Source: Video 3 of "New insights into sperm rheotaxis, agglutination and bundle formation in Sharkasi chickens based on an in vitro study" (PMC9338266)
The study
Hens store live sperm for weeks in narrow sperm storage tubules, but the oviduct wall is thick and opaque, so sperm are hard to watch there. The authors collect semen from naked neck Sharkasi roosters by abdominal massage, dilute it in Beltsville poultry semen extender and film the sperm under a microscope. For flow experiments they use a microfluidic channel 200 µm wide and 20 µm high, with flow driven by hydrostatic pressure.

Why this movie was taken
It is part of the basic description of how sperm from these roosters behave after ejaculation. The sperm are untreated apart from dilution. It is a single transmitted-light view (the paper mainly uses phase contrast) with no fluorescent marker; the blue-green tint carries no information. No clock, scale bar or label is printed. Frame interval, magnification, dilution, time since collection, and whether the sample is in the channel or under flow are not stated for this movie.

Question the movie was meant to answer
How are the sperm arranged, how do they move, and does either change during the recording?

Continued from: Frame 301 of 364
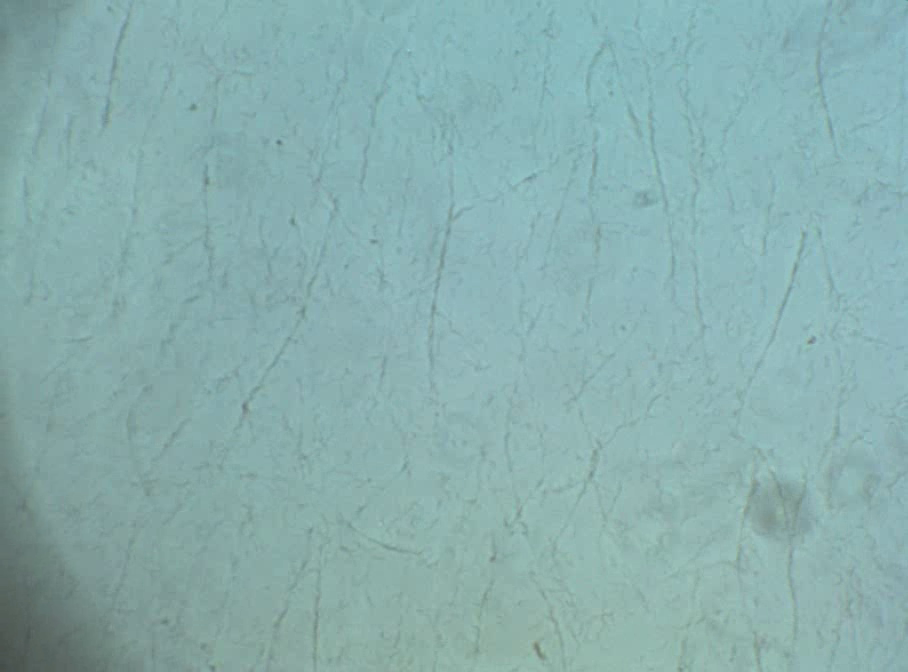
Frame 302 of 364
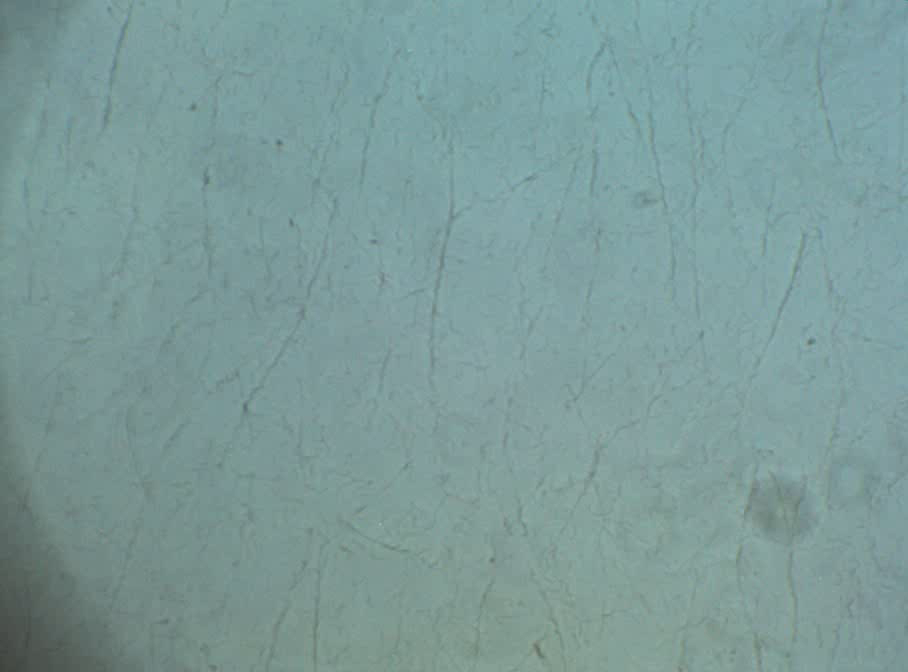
The sperm keep their bundled order over this single step: the Y, the bold oblique bundle at lower left and the crosswise strand at lower centre all hold position and shape. Whatever aligns these cells therefore persists while rearrangement stays slow relative to one frame. Free particles barely shift, giving no sign of a surge in flow.

The best candidate for real change is at the lower left. There a faint bowed strand now runs almost continuously into the lengthwise strand below it, and the bold bundle's thin continuation beyond its dark knot is easier to trace. Sperm overlapping end to end could extend bundles this way, but the field dims and faint detail is redrawn in the same step, so I treat both links as tentative. The same applies to the Y branch, whose contact with the neighbouring bundle looks weaker, and to the altered fine threads between bundles. Swimming direction remains unresolved.

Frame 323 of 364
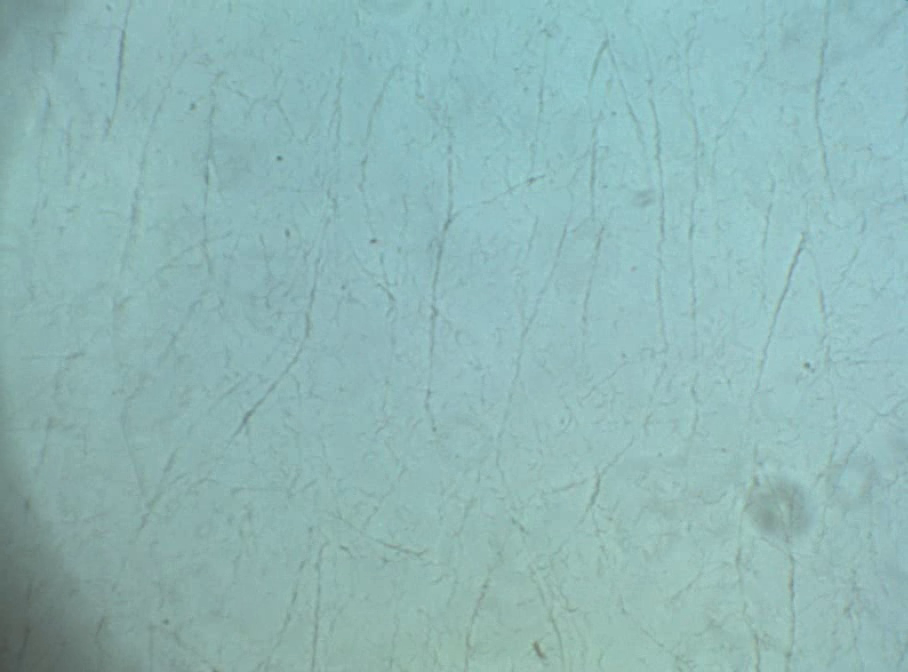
The aligned bundles are holding against the drift while becoming straighter, and crosswise pieces move with the fluid. On the far right, a thin crosswise strand shifts down the axis about as far as the free particle beside it, yet the bold oblique bundle next to them keeps its upper end in place. The Y junction and the V also barely move. Sperm may hold position by swimming against the flow along their bundle, but attachment would look similar.

Right of the V, two tilted strands swing into nearly parallel lengthwise lines. Right of the Y's stem, scattered segments become one long, gently bowed strand, probably as sperm overlap end to end. Brightening may help reveal it, and a longer strand near the left edge, but hardly explains the swing.

The bold lower-left bundle bends more sharply, and its elbow travels down the axis somewhat farther than nearby particles. Drag may contribute, though sperm pushing within the bundle probably add to it. Swimming direction remains unresolved.

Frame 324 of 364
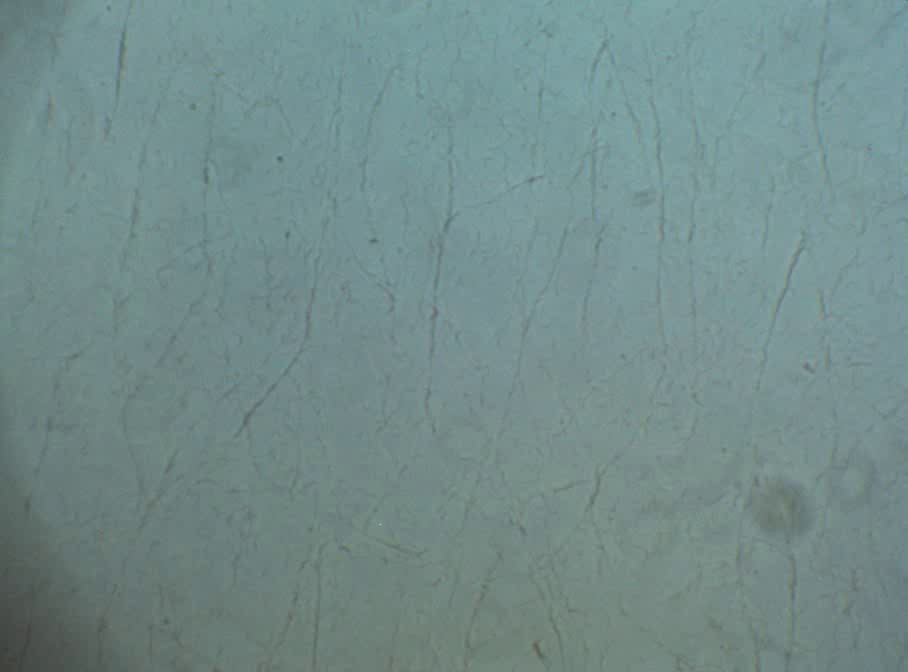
The sperm keep their collective order over this single step. The Y, the V and the sharply bent lower-left bundle all hold position and shape, and free particles barely shift, so neither bundle rearrangement nor drift is fast enough to show clearly between adjacent frames.

The field dims sharply in this step, which tests two readings from frame 323. The long, gently bowed strand right of the Y's stem remains traceable, and the two lines right of the V stay nearly parallel. Both therefore look like real alignment of sperm rather than products of the earlier brightening.

Other differences are weaker evidence. The thin crosswise strand on the far right is now traceable only as a short piece, the lengthwise strand it met is more broken, and the Y branch's link to its neighbour is less continuous. Sperm may be loosening at these contacts, but lost contrast would look the same. The altered fine threads cannot be separated from image refresh, and swimming direction remains unresolved.

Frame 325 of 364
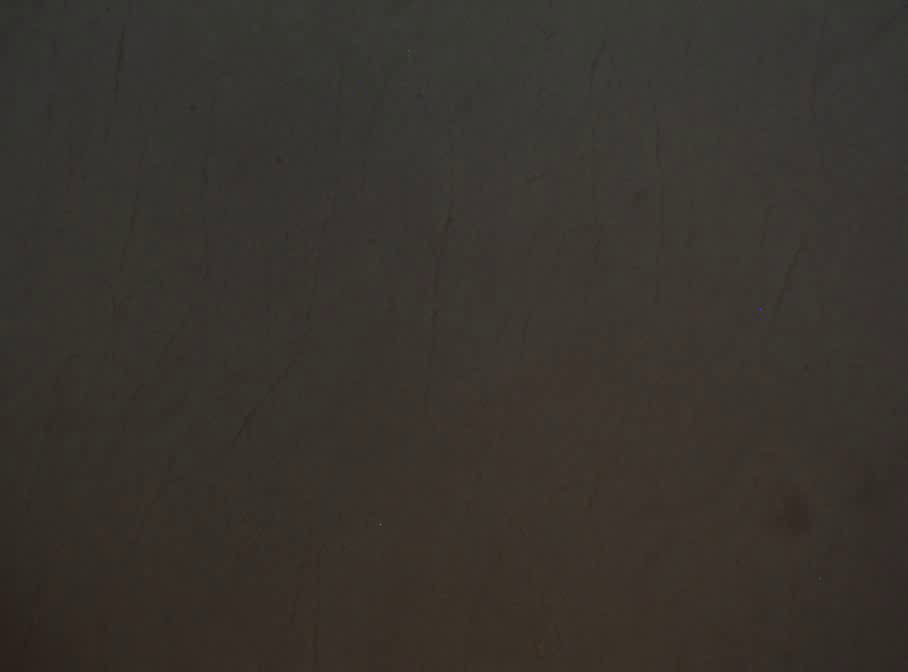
The sperm bundles keep their arrangement over this single step, with no sign of a collective response as the light reaching the camera falls abruptly. The Y's stem, the left arm of the V, the bold far-right bundle and the bent lower-left bundle remain traceable on almost the same lines. Free particles also barely shift, so there is no sign of a flow surge or of bundles being swept away.

The lower tip of the bent lower-left bundle lies very slightly farther along its own line. This would fit its continuing slow travel, but the shift is too small to separate from the lost contrast.

Most fine threads, the Y's branch, the V's right arm and the faint bowed strand at lower left are now largely undetectable. Because the whole field darkens together, this is not evidence that sperm dispersed or stopped beating. The loosening contacts suspected at frame 324 cannot be tested here, and swimming direction remains unresolved.

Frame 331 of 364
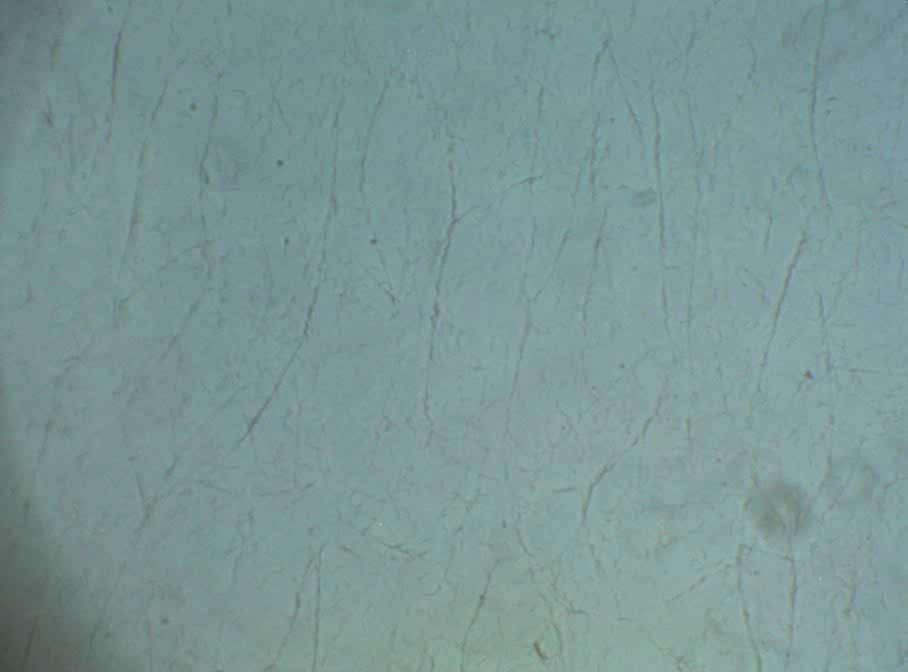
The sperm bundles come through a brief near-blackout with their collective order intact, so the missing detail at frame 325 reflected lost light rather than dispersal. The Y, the V and the bold far-right bundle reappear on almost the same lines. The Y's branch again reaches toward the neighbouring lengthwise bundle, and the thin crosswise strand on the far right is again traceable, so the loosening contacts I suspected at frame 324 are not supported.

At lower left, the bent bundle and the strand above it now read as one long, gently curved line. Sperm overlapping end to end may have smoothed that join, though restored contrast could also reveal it. The bundle's lower tip has not advanced further, so the slight shift at frame 325 was probably not real travel.

The free particles have all moved slightly down the axis across the gap, so the slow flow continued in the dark and the bundles still kept their places. Fine threads are abundant again, but their beating cannot be followed across the dark gap, and swimming direction remains unresolved.

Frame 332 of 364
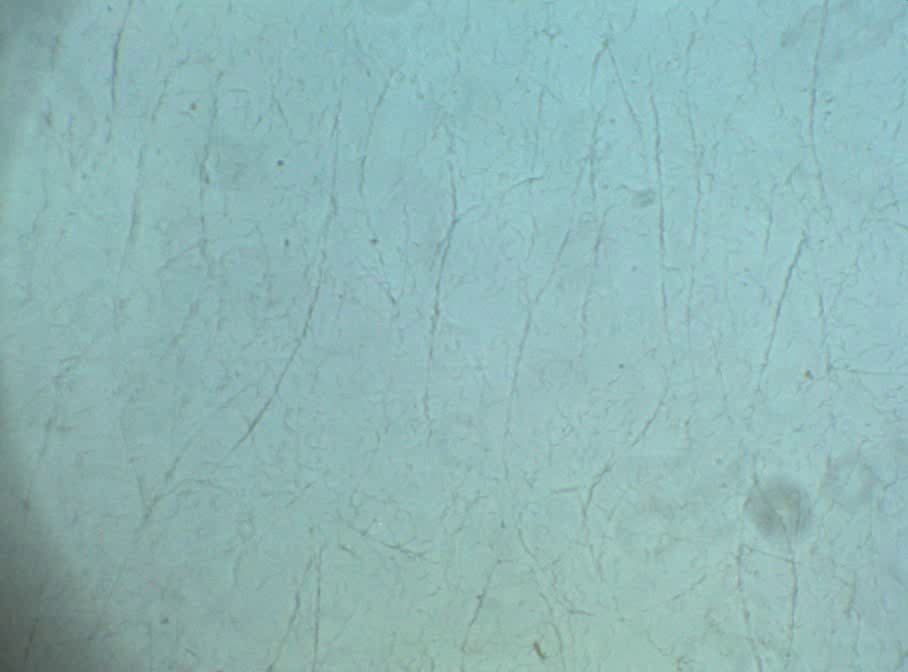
The sperm bundles hold their arrangement over this single step, as the Y, the V, the far-right bundle and the lower-left bundle keep their lines. The lower-left bundle still reads as one smooth curve now that the field is brighter, which modestly supports the end-to-end join suggested at frame 331. Below it, the small three-way meeting of strands also persists, and its arched crosswise arm is easier to trace.

Right of the Y's stem, the bowed strand and the oblique strand above it now read as a more continuous line, and a thin crosswise thread appears to bridge the two strands below the out-of-focus body. The faint arched and oblique threads above the lower-left meeting point become harder to follow. Sperm may be joining or leaving there, but faint detail is redrawn as the field brightens, so none of these is a secure event. Free particles barely shift, and swimming direction remains unresolved.

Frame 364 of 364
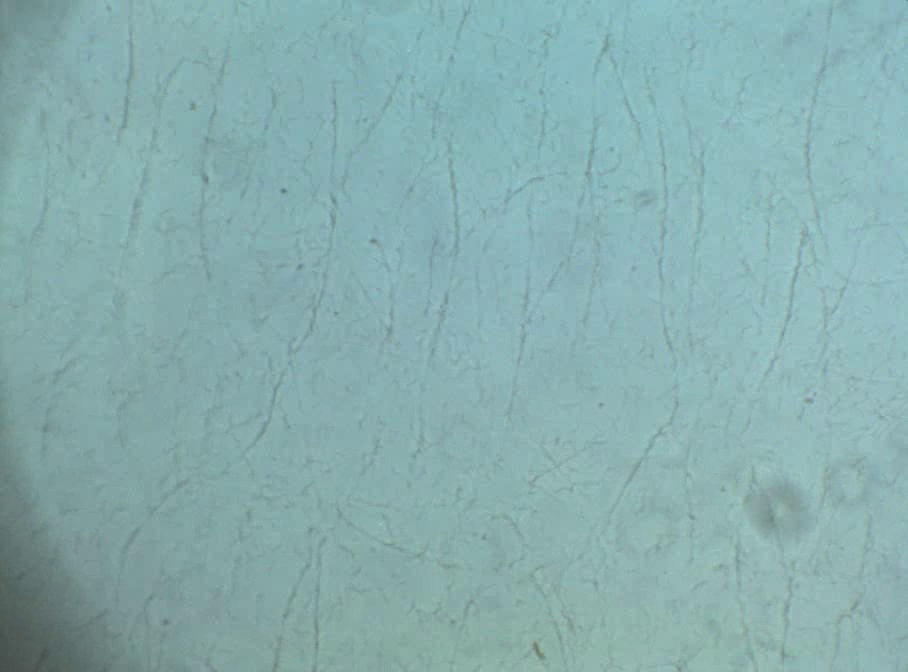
The recording ends with the sperm still exchanging neighbours within a persistent, mostly parallel order. Right of the V, the broken oblique strand becomes continuous early and links through a sharp bend to the long bundle above it by about frame 338; the link is open again near frames 348–353 and closed at the end. The V's left arm similarly merges with the strand below. Sperm probably slide and overlap end to end as these longer bundles form and part.

The central Y comes apart as its branch loses the stem but still reaches the neighbouring bundle. At lower left, the bundle first extends into a long curve, then kinks midway, so its smooth join was real but temporary. The three-way meeting below it becomes one curved strand. The crosswise bridge suggested at frame 332 is not supported.

The free particles go on drifting down the axis, while the V's apex and the upper end of the bold far-right bundle stay in place, so some bundles are held against a flow that runs past them. Held ends and drag would line bundles up, but contacts still open and close, probably because sperm are beating. Overall, bundles turn over while their alignment lasts; its cause and the swimming direction remain unresolved.

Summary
Rooster sperm swim by sending dynein-driven bends along their flagella. Here many seem to lie side by side and end to end in long bundles, surrounded by shorter threads that are probably single or loosely attached sperm. In other work, diluted semen of this strain forms such thread-like bundles within seconds, held by a dense coating that also sticks to stationary objects (PMC9640612). Bundles mostly sharing one axis, and an inverted V whose apex never moved, were present at frame 1. By frame 47 strands had joined in a Y; over frames 58–104 the Y came apart, a long bundle buckled into an elbow and another parted midway. Over frames 104–198, bent bundles broke and some limbs straightened back into line. A new Y formed by frame 244, its stem tightened by frame 290, and it dissolved over frames 332–364 while other strands linked into longer lines. Free particles drifted slowly the same way throughout, one of them crossing nearly half the field height, so the medium was probably flowing. Some bundle pieces travelled with it, while others stayed held at fixed points. Probably, beating sperm slide along neighbours, so contacts turn over while alignment persists. The darkening around frame 325 was optical, because the same bundles returned by frame 331.

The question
The movie answers this partly. Arrangement is clearest: long, mostly parallel bundles among finer, variously oriented threads, at both frame 1 and frame 364. Their shared axis lies within about ten degrees of the drift. The bundles change by bending, breaking, straightening and rejoining (frames 58–104, 104–198, 244–290 and 332–364), but the axis lasts, with no lasting shift to dispersal, growth or tighter order. Movement is less certain. In steady light the fine-thread pattern loses most of its resemblance to itself within five frames, and allowing for drift does not restore it, which suggests beating, although video compression adds to the change. The junction creeping against the drift by frame 290 also suggests active sperm; the sideways buckling by frame 104 does not, since flow against a held end could cause it. Individual sperm cannot be followed, so swimming direction, speed and beat remain unknown. What aligns the bundles also remains open: drag on held bundles, swimming against flow, cell contact or a sticky coating.

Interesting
1. Bundles buckle, break and realign (frames 58–198). Slow flow pushing a bundle against a held end, or sperm pushing in opposite directions inside it, could compress it. Sure of the cycle, unsure of its cause. Label a few sperm nuclei or mitochondria to read polarity and sliding, and compare reversibly immobilised sperm under the same flow.

2. The second Y's junction crept against particle drift between frames 244 and 290, then nearly stalled, whereas the first Y moved down the drift at about half the particles' speed. Sperm may zip bundles together, or swim upstream within them. Fairly sure of the movement, unsure of the mechanism. Track labelled sperm while stopping and reversing a known flow.

3. Some bundles are held at fixed points: the V's apex from frame 1 to the end, the upper end of the oblique bundle left of centre at a speck from about frame 213, and the upper end of the bold far-right bundle late in the movie. Another strand left its speck between frames 198 and 220, so such contacts can release. This fits the reported stickiness of these bundles (PMC9640612) and might bear on how sperm hold position in the hen. Confident that these points stay still, moderately confident that they are attachments. Vary surface coating, remove seminal plasma, stain the coating, and measure detachment under rising flow.

